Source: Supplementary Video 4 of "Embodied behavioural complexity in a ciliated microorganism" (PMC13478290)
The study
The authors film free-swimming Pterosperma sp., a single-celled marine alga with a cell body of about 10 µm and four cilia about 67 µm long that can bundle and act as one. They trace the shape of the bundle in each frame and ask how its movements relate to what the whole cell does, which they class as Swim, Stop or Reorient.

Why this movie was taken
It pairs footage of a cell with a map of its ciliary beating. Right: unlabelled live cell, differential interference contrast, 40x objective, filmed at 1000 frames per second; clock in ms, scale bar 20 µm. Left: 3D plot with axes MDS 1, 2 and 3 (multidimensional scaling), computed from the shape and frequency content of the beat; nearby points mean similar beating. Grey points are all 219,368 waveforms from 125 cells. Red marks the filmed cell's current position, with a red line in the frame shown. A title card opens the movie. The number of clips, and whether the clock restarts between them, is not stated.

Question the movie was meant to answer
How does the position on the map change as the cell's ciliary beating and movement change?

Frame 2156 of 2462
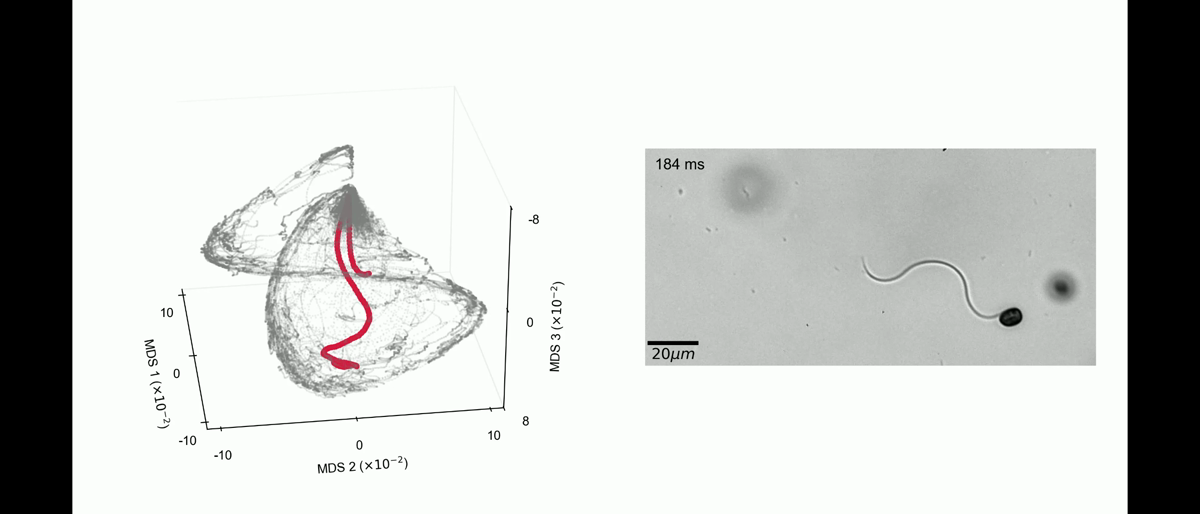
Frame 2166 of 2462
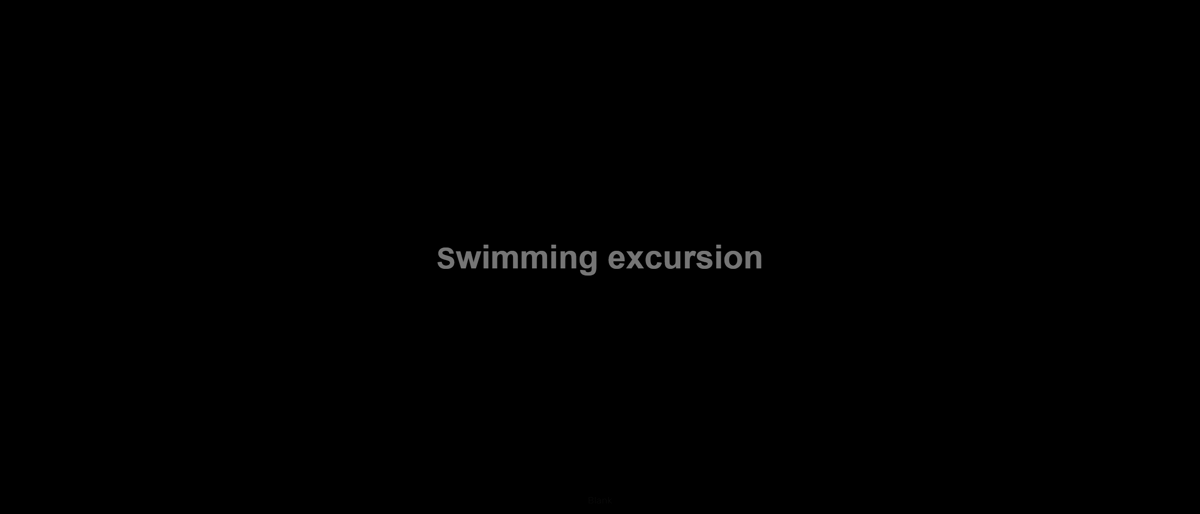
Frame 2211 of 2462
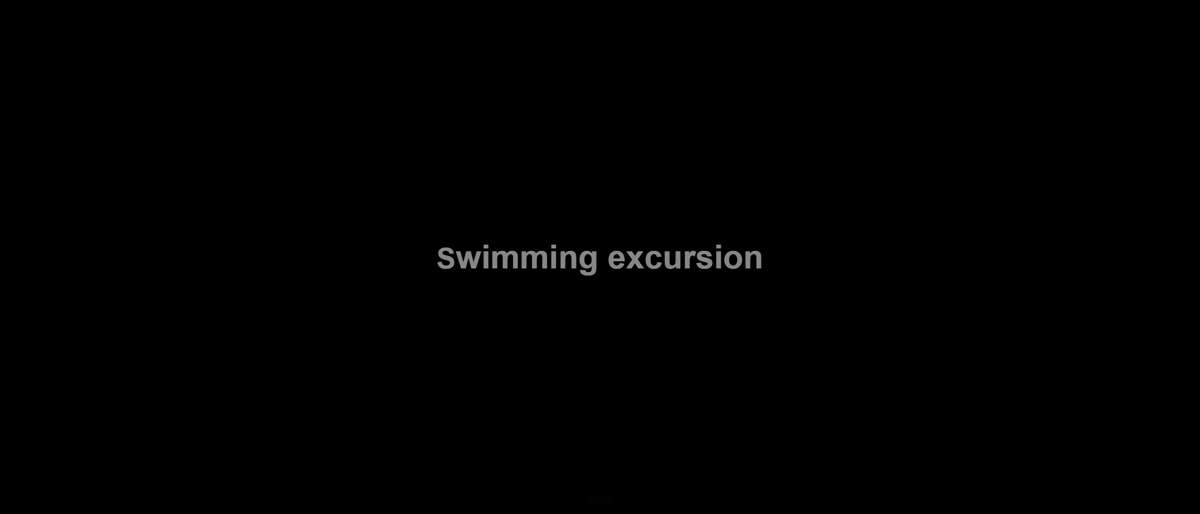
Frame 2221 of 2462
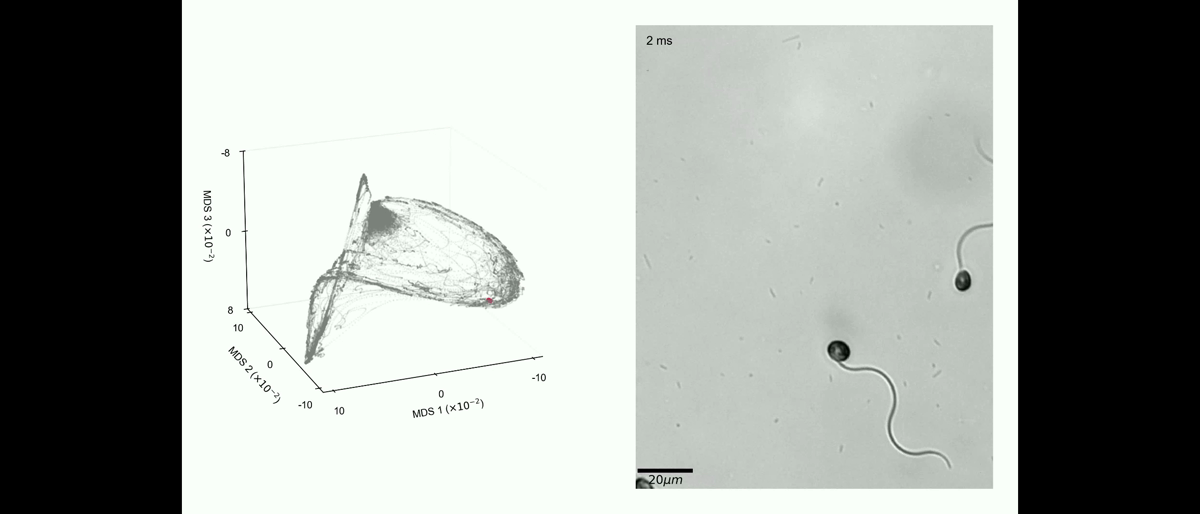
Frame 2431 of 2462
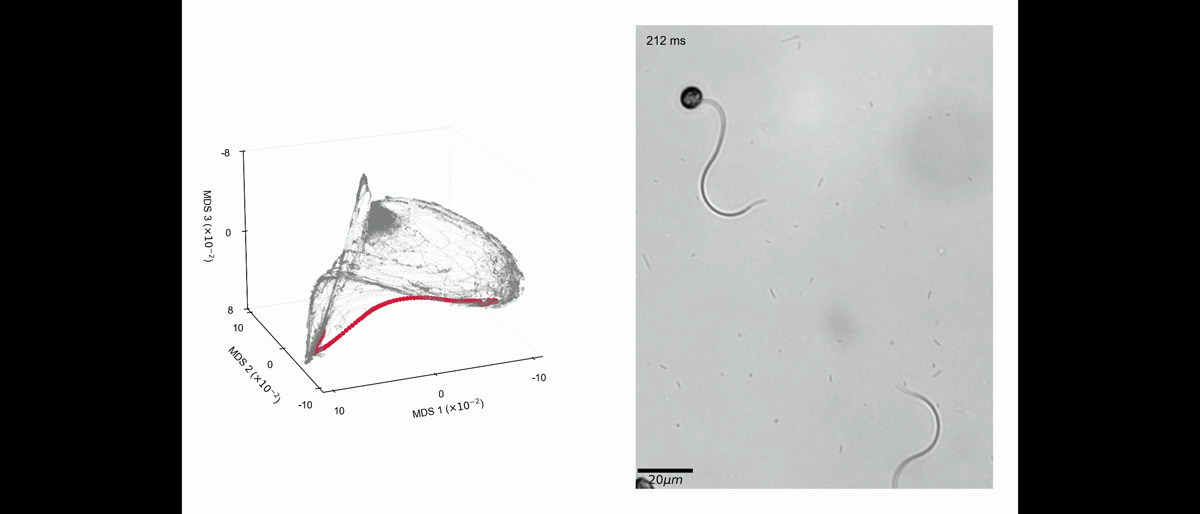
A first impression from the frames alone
The base pauses and restarts in a new beat while the old waves run on outside it. The stretch beside the body goes almost straight for about 10 ms while earlier bends continue to the tip. Bends of at least twice the wavelength then spread from the base at about 35 Hz instead of 80 Hz. The bundle therefore briefly carries two programmes, with the boundary between them moving outward. In the frames this is a discrete, base-initiated switch and not the gradual drift of the first two cells. Inference: the base acts as a resettable pacemaker, and the outer bundle propagates what it receives without needing continued drive. That all four cilia make the switch without unbundling implies a signal shared at their bases or strong mechanical coupling.

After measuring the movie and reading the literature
Cilia bundle goes straight before changing its beat
In two filmed cells of this alga, an abrupt change in how the bundle of four cilia beats went with a brief moment when the part next to the body was almost straight, while older waves were still travelling, more slowly, towards the tip.

Pterosperma swims by sending waves from the body outward along a bundle of four cilia. The first reader saw the bundle of the fourth cell go straight at its base, then restart in a slower beat while older waves ran on.

I first state the limits. The files give one frame per 5 ms, two cells show an abrupt switch, and nothing here measures calcium or single cilia.

The straight base is real. Traced in all 43 frames, curvature of the first 30 um is 0.030 rad/um at 132 ms, below everything up to 127 ms (at least 0.068) and the later beat (at least 0.054). Only one sampled frame shows it; the pause is under 10 ms. The beat goes from 79 to 38 Hz. Wavelength grows 1.25-fold by bend spacing or 1.6-fold by phase fit, not twofold.

Amplitude is lost near the body first: at 132 ms 0.30-0.46 of normal in the inner 40 um, 0.88-1.00 further out, where it falls 5 ms later. Three measurements speak against a clean moving boundary. Outer waves slow, from about 142 to 91 degrees per frame. At 30-50 um this slowing already shows in the straight-base frame. And the first new bends are small and closely spaced before the long slow beat appears.

It repeats in one of two other movies opened. The Video 3 cell straightens at its base at 297 and at 347-357 ms. The second event spreads outward and the base restarts while the tip is still straight; the first is less clean. This cell goes to a higher frequency. So 2 of 2 abrupt switches show basal straightening, with clear outward spread in 2 of 3 events. In one clip of gradual drift from 71.5 to 46.5 Hz, no frame of 112 is comparably straight; a second control is only partial.

The favoured reading is that bend formation at the base fails briefly and restarts. A pacemaker is inference, because any base-to-tip wave carries a basal change outward. A bundle-wide drop in motor activity, or one oscillation fading into another, remains possible. Undriven outer propagation is unsupported and a shared signal untested.

The paper plots these events, in the kymograph of Fig. 3c and probably the dark-blue path of Fig. 4c, and reports sharp changes after excursions. It calls the Fig. 3 change rapid but continuous. In what I read, no basal straightening is mentioned. Bends starting at the base from rest are known in sperm. This is a new case of a known kind, checkable in the authors' full-rate traces.

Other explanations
A. Bundle-wide drop in motor activity, showing most at the base because new bends must start there. For: outer slowing at 132-142 ms, at 30-50 um already in the straight-base frame. Against: outer amplitude still 0.88-1.00 then. About 40% as a contributor; it can coexist with the favoured view.
B. One oscillation replacing another, with amplitude passing near zero and no special pause control. For: dip and recovery, intermediate bends at 137-147 ms; in Video 3 a decline before 297 ms. About 40% as the mechanism; cannot be separated here from a commanded pause.
C. Ordinary beat phase: rejected for clip 4 (0.030 against at least 0.068) and for 357 ms in Video 3 (0.008); less firmly for 297 ms.
D. Tracking, focus or out-of-plane roll: length is constant (184 px at 132 ms) and the raw frame is straight, but the very base looks fainter there, so some out-of-plane motion is possible. About 10%.
E. Disturbance by the neighbour cell: it is tens of um away and keeps beating by eye; not measured. About 3%.

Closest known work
PMC13478290 (source, opened): the same switches are plotted; the straight base is not described in what I read.
PMC10061002 (opened at keyword passages), nearest outside paper: in demembranated Ciona sperm given ATP, the first bends form at the base and propagate to the tip; it also cites quiescence in sea urchin sperm. Same: beating starts at the base from a non-beating state. Differs: start from rest, one cilium. Left as new: a momentary basal straightening between two ongoing swim beats of a bundle, in 2 cells.
PMC7595685 (abstract only): Leishmania flagellum uses a tip-to-base and a base-to-tip beat; direction differs, no basal pause in the abstract.
PMC7616082 (abstract only): octoflagellate run-stop-shock motility.
PMC7616081 (abstract only): Chlamydomonas beat noise and recovery after forcing.

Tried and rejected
Ordinary-phase explanation: rejected. Timing the front by residual from the extrapolated beat: failed, all segments deviate at 132 ms, mixing phase lag with amplitude loss; amplitude and phase were then separated. Front speed: not quoted, 5 ms sampling too coarse. Neighbour cell as measured control: tracing failed in several frames, by eye only. Clip 2: 47 of 153 frames traced; clip 3: 25 of 37 with bad lengths; so clip 2 is a partial and clip 3 no control. The red map path was not used for timing, since wavelets smear time.

